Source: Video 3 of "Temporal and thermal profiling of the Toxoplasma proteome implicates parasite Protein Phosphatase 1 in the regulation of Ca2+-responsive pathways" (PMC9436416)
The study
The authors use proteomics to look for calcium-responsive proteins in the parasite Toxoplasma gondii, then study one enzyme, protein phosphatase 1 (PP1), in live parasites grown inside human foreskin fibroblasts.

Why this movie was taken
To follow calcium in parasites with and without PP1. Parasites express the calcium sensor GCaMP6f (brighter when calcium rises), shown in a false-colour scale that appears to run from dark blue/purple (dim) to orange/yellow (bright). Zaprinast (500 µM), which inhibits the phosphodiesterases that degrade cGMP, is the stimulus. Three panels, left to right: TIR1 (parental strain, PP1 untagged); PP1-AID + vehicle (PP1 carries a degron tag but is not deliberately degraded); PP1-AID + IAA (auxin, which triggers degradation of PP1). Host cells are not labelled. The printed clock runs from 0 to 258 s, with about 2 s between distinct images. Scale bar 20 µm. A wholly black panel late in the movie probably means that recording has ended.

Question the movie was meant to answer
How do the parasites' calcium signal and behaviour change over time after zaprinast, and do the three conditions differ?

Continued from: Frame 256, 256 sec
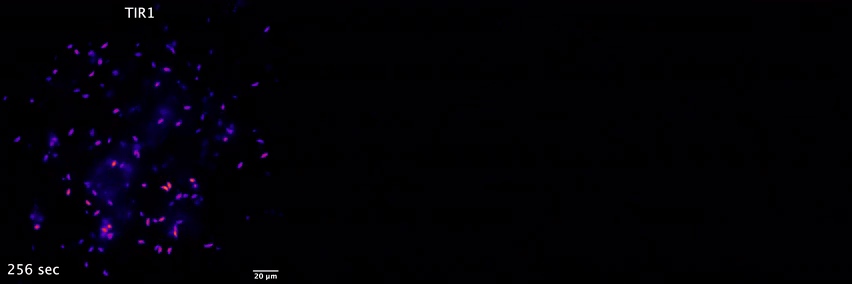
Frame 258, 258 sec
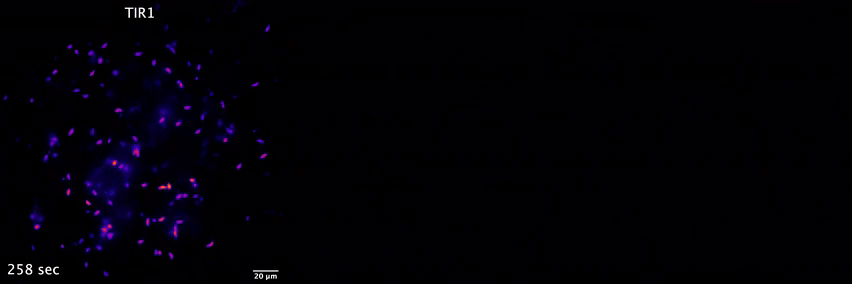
Freed parental parasites are still moving on raised calcium as the recording ends, though only a minority move at a given moment. Over these 2 s most cells shift less than about 1 µm, while the clearest movers cover roughly 1.5-2 µm, or about 1 µm/s, in the range I measured for earlier gliders. One of the brightest pair swings from an angled to a sideways position, and another parasite pivots. Many others, including a small group that never fully dispersed, barely move while their GCaMP6f signal stays moderate to bright, so raised calcium does not by itself guarantee movement; adhesion or intermittent motor activity probably also matters.

In the upper region, one parasite fades while others brighten. This could be calcium fluctuation, tilting or a change of focus, which one interval cannot separate. The glow around the old vacuoles persists. The PP1-AID panels remain blank, so the comparison between conditions gains nothing further.

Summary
Toxoplasma tachyzoites leave their host cell when cGMP, sustained here by zaprinast, activates protein kinase G and raises cytosolic calcium (PMC4850295). From other work, calcium then drives microneme secretion, vacuole rupture and gliding. Parasites began at rest, with dim GCaMP6f in compact vacuoles (0 s). Parental vacuoles fired individually, half of them by about 50 s. The first opened at about 68-72 s, others followed from 74-78 s, breakout was wide by 104 s, and some parasites still moved with raised calcium at 258 s. PP1-AID + vehicle vacuoles fired about 20 s later (half by about 70 s); single parasites left from 80-84 s and many vacuoles opened from about 88-96 s. In PP1-AID + IAA, one small body fired by 82 s, a first group rose at 92-96 s, and strong release began near 116 s; half of the responders had risen only by about 145 s. Some dipped, paused or faded and rose again. One parasite glided from 132 s, the first group opened at 144-166 s, and the largest emptied from about 200 to 254 s. Many depleted vacuoles opened within 10-20 s of a strong rise, so PP1 probably acts mainly before full release.

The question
Zaprinast raises calcium in all three conditions, and breakout generally follows, but timing differs. At 86 s most parental vacuoles are bright and some are open, vehicle vacuoles are bright but mostly compact, and nearly all PP1-depleted vacuoles are still dim. At 126 s both PP1-competent populations are dispersing while only some depleted vacuoles have fired. At 184 s depleted vacuoles are still firing and opening, and two that rose at 116-124 s never opened before the recording ended. The delay and unevenness are clear in these fields; causes and effect size are only partly answered. In the study's companion recording with the ionophore A23187, vehicle again lagged the parental line by about 30 s, but depleted parasites fired no later than vehicle ones. This suggests that the extra delay on PP1 loss depends on the route that zaprinast uses, and that the vehicle lag does not. There is one field per condition, starting brightness differs, stimulus time and residual PP1 are unknown, and both PP1-AID recordings end before 258 s.

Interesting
1. Calcium often rose in two steps, in every condition: parental (surges at 66-70 s), vehicle (84-86 s) and depleted (142, 176 and 194-204 s). Other work with zaprinast also saw two peaks before vacuole rupture (PMC4850295). What differs after PP1 loss is the long, unstable interval between steps. Several surges came within seconds of a first parasite escaping nearby, once clearly after it (172 then 176 s), so the second step may include calcium entering through damaged membranes. Sure of the pattern, unsure of the cause. Test: repeat without external calcium, with a vacuole-leak marker.

2. Vacuoles fired in scattered order, while sisters in some followed within about 4-6 s. Thresholds may be set per vacuole, with coupling through the residual body, through which sisters share soluble protein but separate vacuoles do not (PMC5477499). Sure of the scatter, less sure of coupling. Test: laser-ablate one sister or use parasites lacking myosin I.

3. A diffuse glow with fairly distinct edges persisted where parasites left (112-184 s, and again in depleted parasites at 224-254 s). It could be GCaMP6f spilled into host cytoplasm, implying damage to parasites or residual bodies, or defocused cells. Unsure. Test: z-stacks with a calcium-insensitive parasite protein and a host-cytoplasm marker.

